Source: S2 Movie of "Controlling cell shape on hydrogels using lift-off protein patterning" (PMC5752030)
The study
The authors print extracellular matrix protein in defined shapes on polyacrylamide gels, comparing photoresist lift-off patterning (LOP) with the widely used microcontact printing, and culture epithelial cells on the patterns.

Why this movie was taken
It is one of a set showing single cells or cell pairs on gels made by each method. This one shows pairs of MDCK (dog kidney epithelial) cells on LOP gels of 25 kPa stiffness, seeded 16 hours before imaging. The protein is collagen I mixed with fluorescently labelled gelatin, laid down as a square frame with an uncoated centre. Each row is a separate pair. Columns, left to right: labelled gelatin (the protein pattern), phase contrast (cell outline) and LifeAct-GFP (actin structures). Widefield microscope, 40x air objective; one frame every 5 min, clock at upper left running from 0 to 60 min. Scale bar 45 µm.

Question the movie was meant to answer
How do the two cells of a pair, their outer edges and their actin behave over time on a square frame of matrix protein?

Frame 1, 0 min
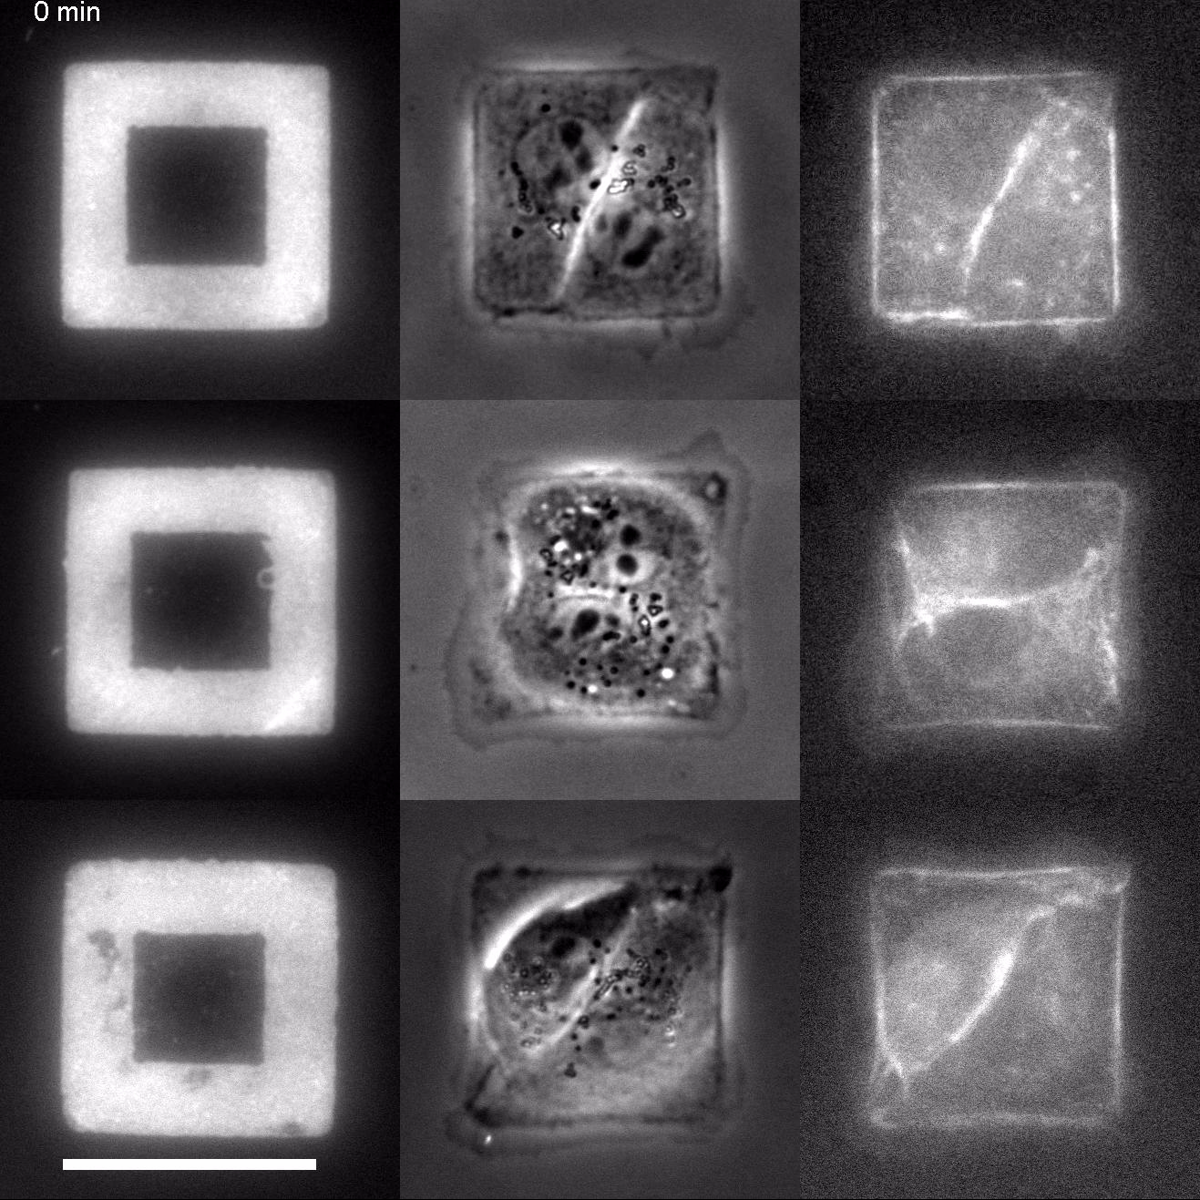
Each pair of MDCK cells is a minimal epithelium: two cells grip collagen through integrins, pull on it with actomyosin, and join each other through cadherin-based adhesions coupled to actin. The gel resists non-specific attachment, so adhesion should be confined to the printed frame, which the gelatin marks as a band about 47 µm across around a bare centre. The movie asks whether this geometry fixes the cells' outer edges and junction, or whether these keep remodelling.

After 16 hours, all three pairs have filled the square and roofed over the bare centre, where they are probably suspended or only weakly attached. LifeAct marks thin, fairly straight actin bundles along most outer edges, as expected of contractile cables held between corner adhesions, although tension is not measured here. A strong actin band also marks each cell–cell contact. It runs obliquely across the top and bottom pairs and transversely across the middle pair, where it splays where it meets the outer edges, probably because junctional and edge actin are connected there.

The top pair is flat and neatly square. The middle pair has thicker, rounded cell bodies and a thin skirt beyond its actin-lined border, suggesting lamellipodia probing past the matrix. In the bottom pair, one cell is domed, with a bright phase halo along its flank.

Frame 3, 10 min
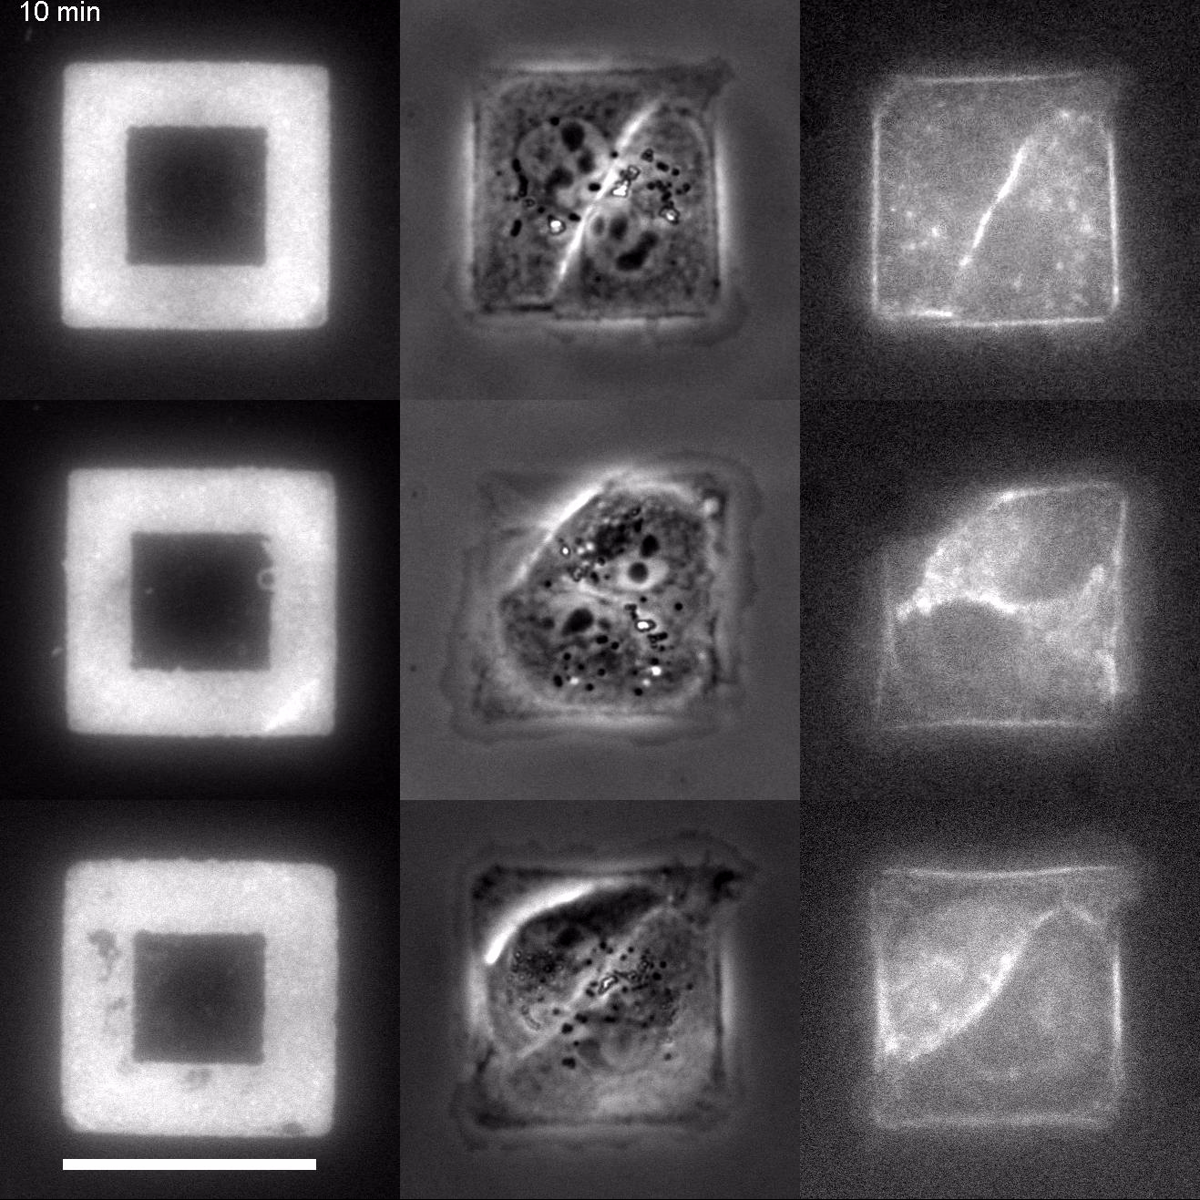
The upper cell of the middle pair is letting go of one corner of the matrix. Its free edge, already notched beside the junction at 0 min, draws inward step by step until it forms a smooth arc from the top side to the contact, and LifeAct becomes denser in the shrinking region. The gelatin there stays intact, but its corner springs outward by about 0.25 µm, as expected if the cell had been pulling the soft gel inward and that traction is now lost. Actomyosin contraction probably overcame the local integrin adhesions. Faint strands across the vacated corner are probably retraction fibres. The contact holds and begins to turn clockwise by roughly 10°, while the lower cell's body bulges outward beside it, perhaps taking up freed space.

In the bottom pair, the contact is S-shaped from the start. Its upper end leaves the corner and slides onto the adjoining side, while its lower end begins to climb away from the opposite corner and its actin band becomes slightly less intense. Both ends moving the same way around the square suggests that the pair is starting to turn inside a nearly constant outline. The top pair barely changes, showing that the same frame can support either a stable outline or active retraction.

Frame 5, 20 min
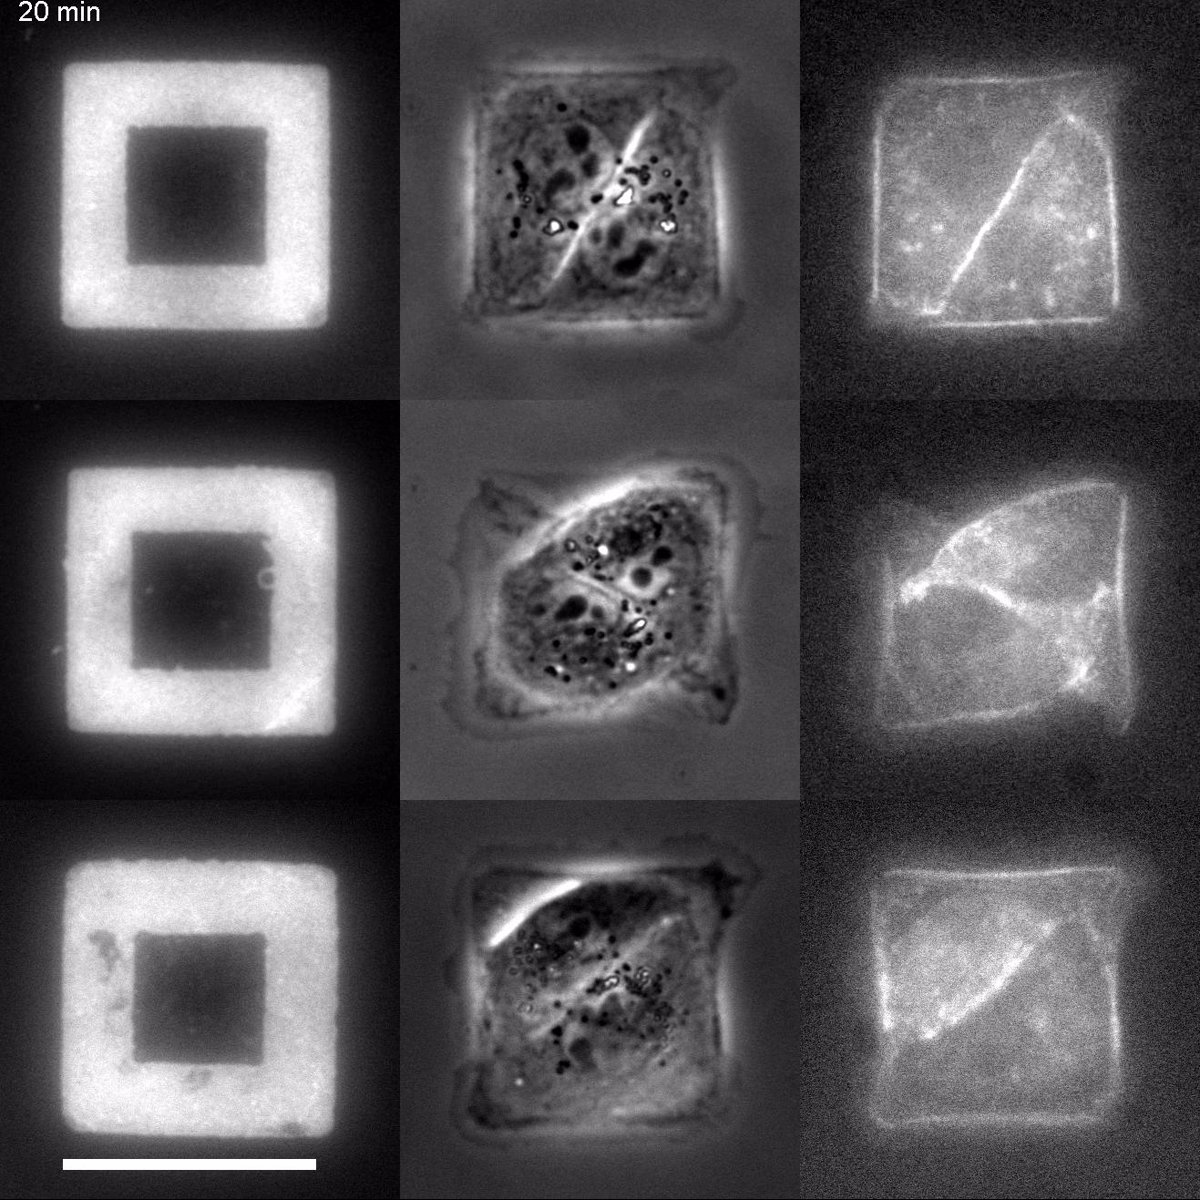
The middle pair is now giving way at a second corner, diagonally opposite the first. A bright LifeAct streak along the lower cell's edge condenses into a clump at that corner by 15 min, as the edge bulges outward there. By 20 min the clump lies further in and the adjoining edge has pulled into a notch, leaving a narrow tail on the corner. This probably reflects local contraction against one surviving adhesion. The gelatin corner moves outward by about 0.25 µm, so the gel is relaxing here as it did under the first corner. The two corners still held move slightly inward, suggesting that the pair now pulls mainly along that other diagonal. At the first corner, textured membrane and faint LifeAct now occupy the vacated area, so thin re-spreading is as plausible as the retraction fibres suggested earlier.

All three pairs are turning clockwise within their squares. The middle contact swings by about 17° and the bottom one by about 13°. In the bottom pair, the junction straightens and a gap opens between its actin band and the side, though membrane contact may persist. The top pair's contact turns only about 4°: one end slides along the edge while the actin band that cuts the corner at the other end sharpens.

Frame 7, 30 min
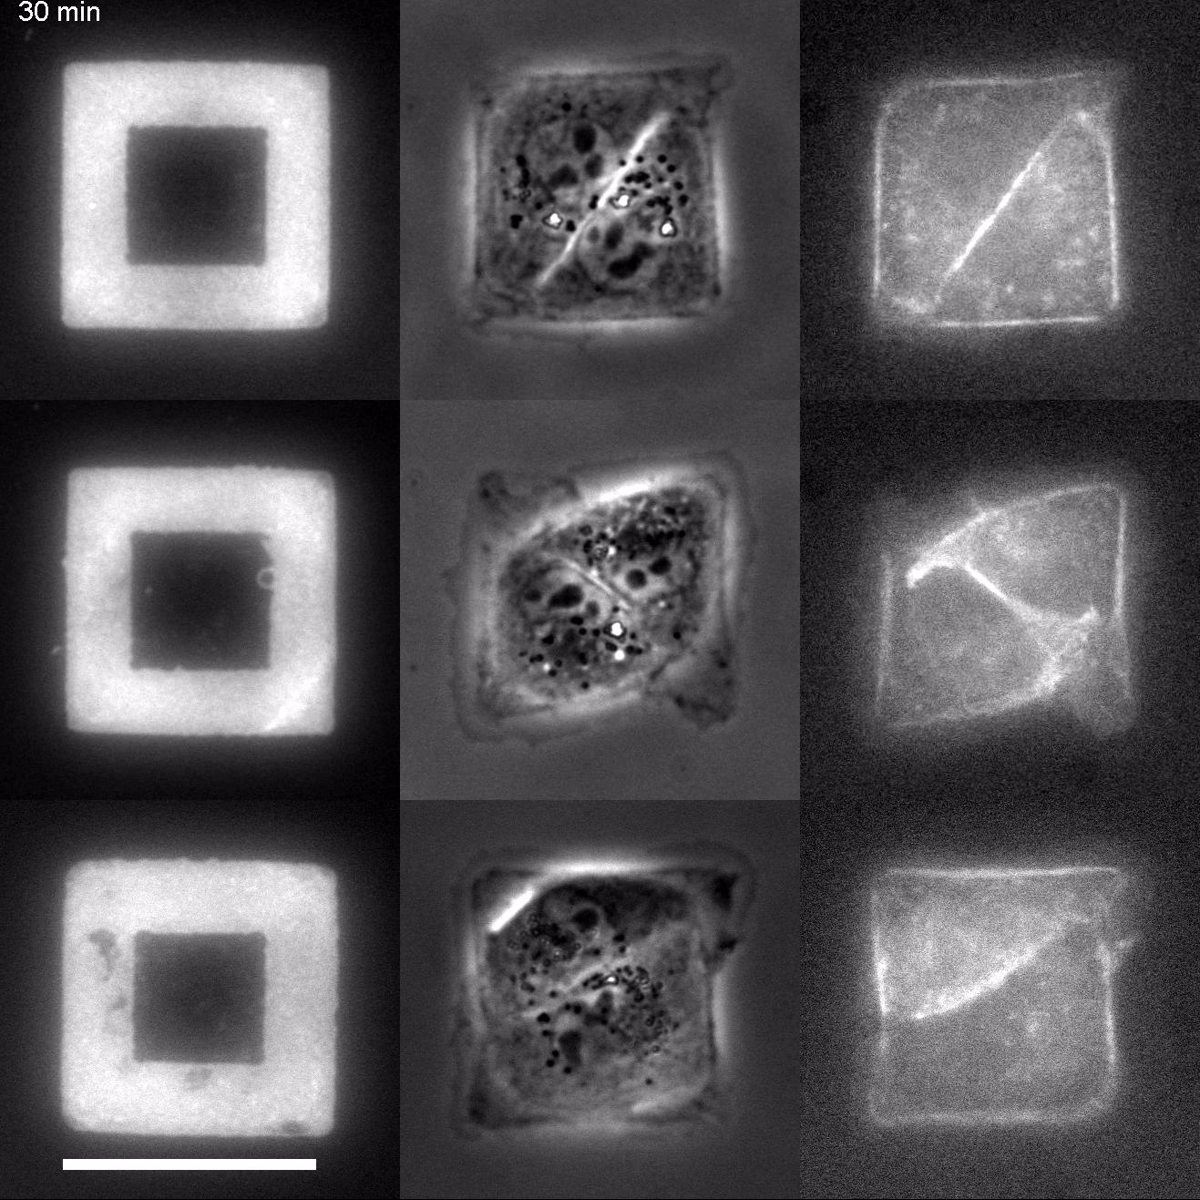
The middle pair has switched from letting go to re-spreading at its second vacated corner. By 25 min a ruffled sheet spans the gap between the surviving tail and the notched edge, and by 30 min it fans out over most of the corner. LifeAct is diffuse in this sheet but condenses into a bundle behind it, consistent with a branched-actin lamellipodium ahead of a contractile arc. The contact, still turning clockwise by about 11°, points toward the sheet's inner margin, so the sheet probably comes from the upper cell, which would be taking over a corner the lower cell gave up. The gelatin corner begins to move back in, from about 0.25 to 0.1 µm beyond its starting place, suggesting that traction is returning. Textured membrane also broadens at the first corner, strengthening the re-spreading interpretation; the collagen there probably remains adhesive. The contact's actin straightens and sharpens, which could mean rising junctional tension.

In the bottom pair, the contact turns by a further 9° or so and its actin extends back toward the side it had left, while the domed cell's phase halo shortens, suggesting partial flattening. A small actin-containing protrusion emerges where the contact meets the opposite side. The top pair keeps its square, though actin at one junction foot fades.

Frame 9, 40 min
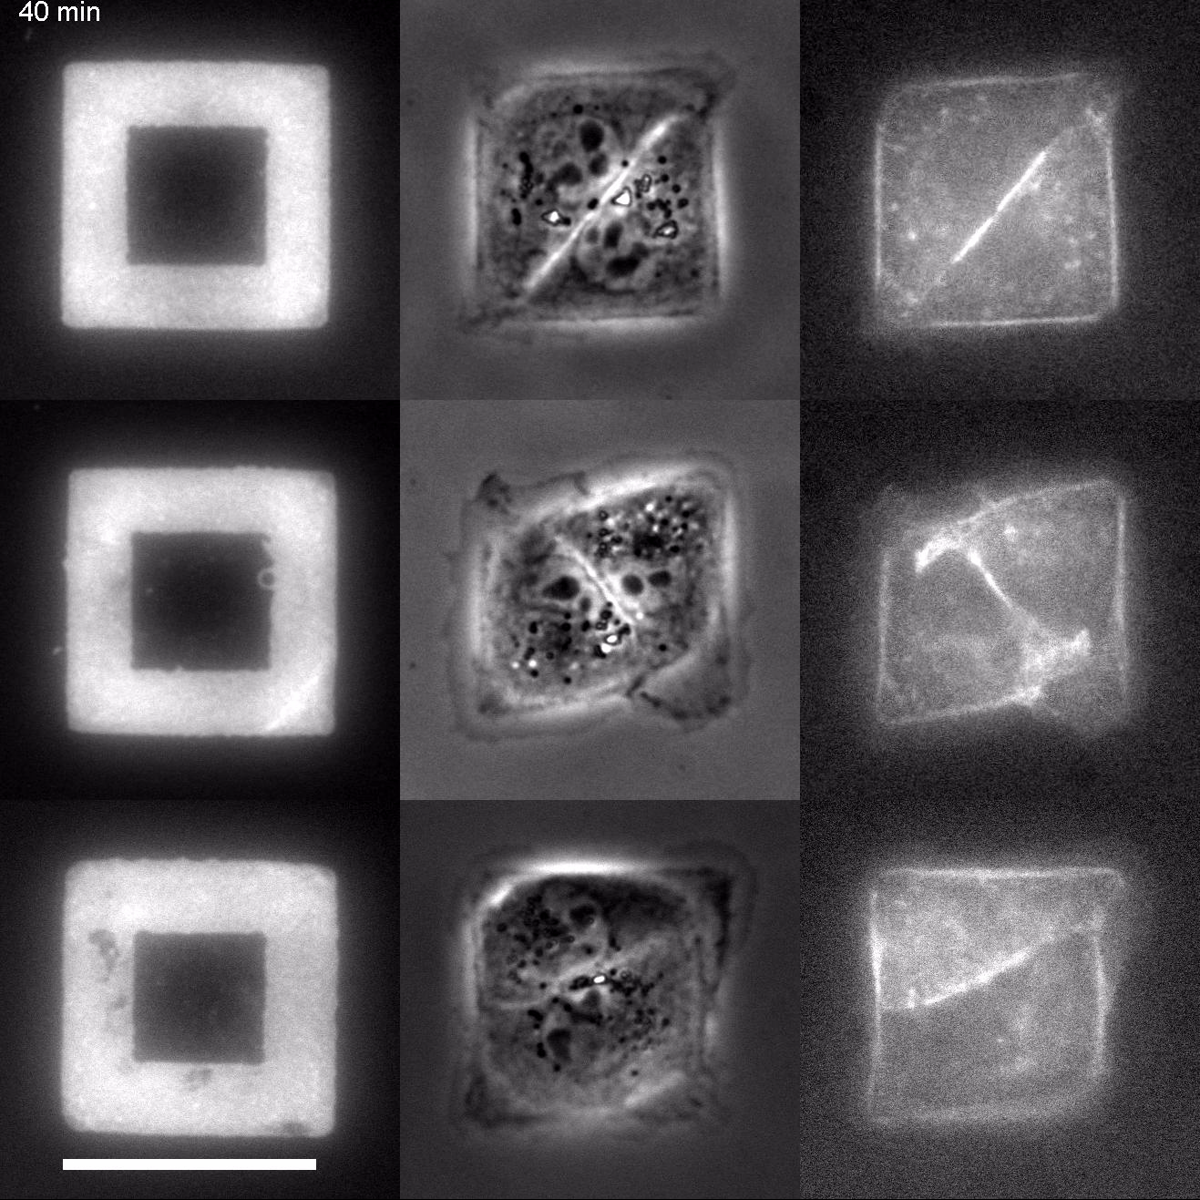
The middle pair keeps re-covering both vacated corners while it turns, but its actin bundles stay set back. At the second corner the ruffled sheet widens into a rounded fan with a dark rim, while the dense LifeAct bundle behind it loosens into a broad mesh. This suggests that a contractile arc is being remodelled as new adhesions probably form ahead of it; the gelatin corner is back at its starting position, consistent with restored pulling. The contact swings about 17° further clockwise, close to 60° since the start, and its lower end moves toward that corner. Its actin stays straight but thins, which weakens the earlier suggestion of rising tension.

In the top pair, strong junctional actin shrinks to the middle of the contact, although the phase boundary still runs nearly corner to corner. The cells therefore redistribute actin without visibly separating.

The bottom pair's domed cell spreads further, as its halo fades at the corner, and junctional actin reattaches to the side it had left. The lower cell begins letting go of its free corner: its actin border rounds and draws in by about 3.5 µm, streaked membrane appears outside it, and the gelatin corner moves outward as traction there falls. Between these, the small protrusion merges into a thin sheet outside an actin-lined edge that bows inward.

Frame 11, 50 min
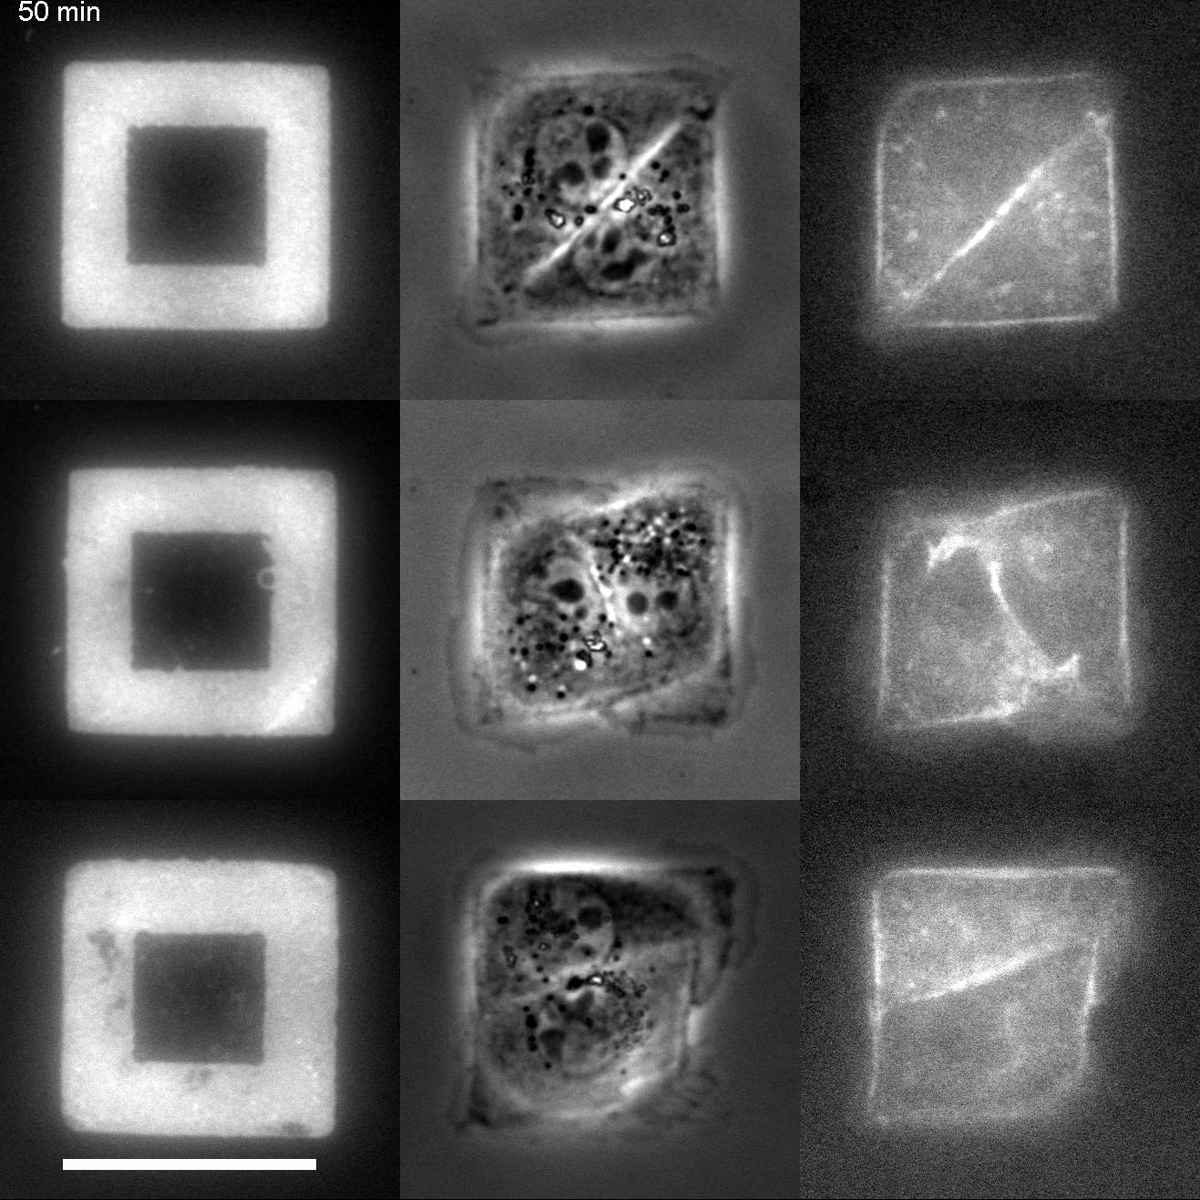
The middle pair is restoring its square outline. At the second vacated corner, the ruffled fan straightens by 45 min into a right-angled sheet whose dark rim lies near the matrix border, and by 50 min textured membrane also fills the first corner. The advancing lamellipodia probably find too few integrin attachments beyond the collagen, although a thin skirt still overhangs it. Dense actin remains behind both sheets, and the contact bows as it turns another 12° or so, so its cytoskeleton has not returned to the corners with the membrane.

The bottom pair's lower cell completes its retreat from the free corner. The actin border, already rounding at 40 min, draws in a further 2 µm or so by 45 min and then holds as an arc, leaving streaked membrane outside, consistent with retraction fibres and local contraction. The gelatin corner now sits about 0.5 µm outside its starting position, as expected when the cell stops pulling on the gel. At the neighbouring corner, thin ruffles persist beyond the actin edge, while the upper cell's remaining corner halo fades, suggesting more flattening there.

In the top pair, junctional actin re-extends almost corner to corner, so its earlier shrinkage was reversible remodelling, not progressive loss of the contact.

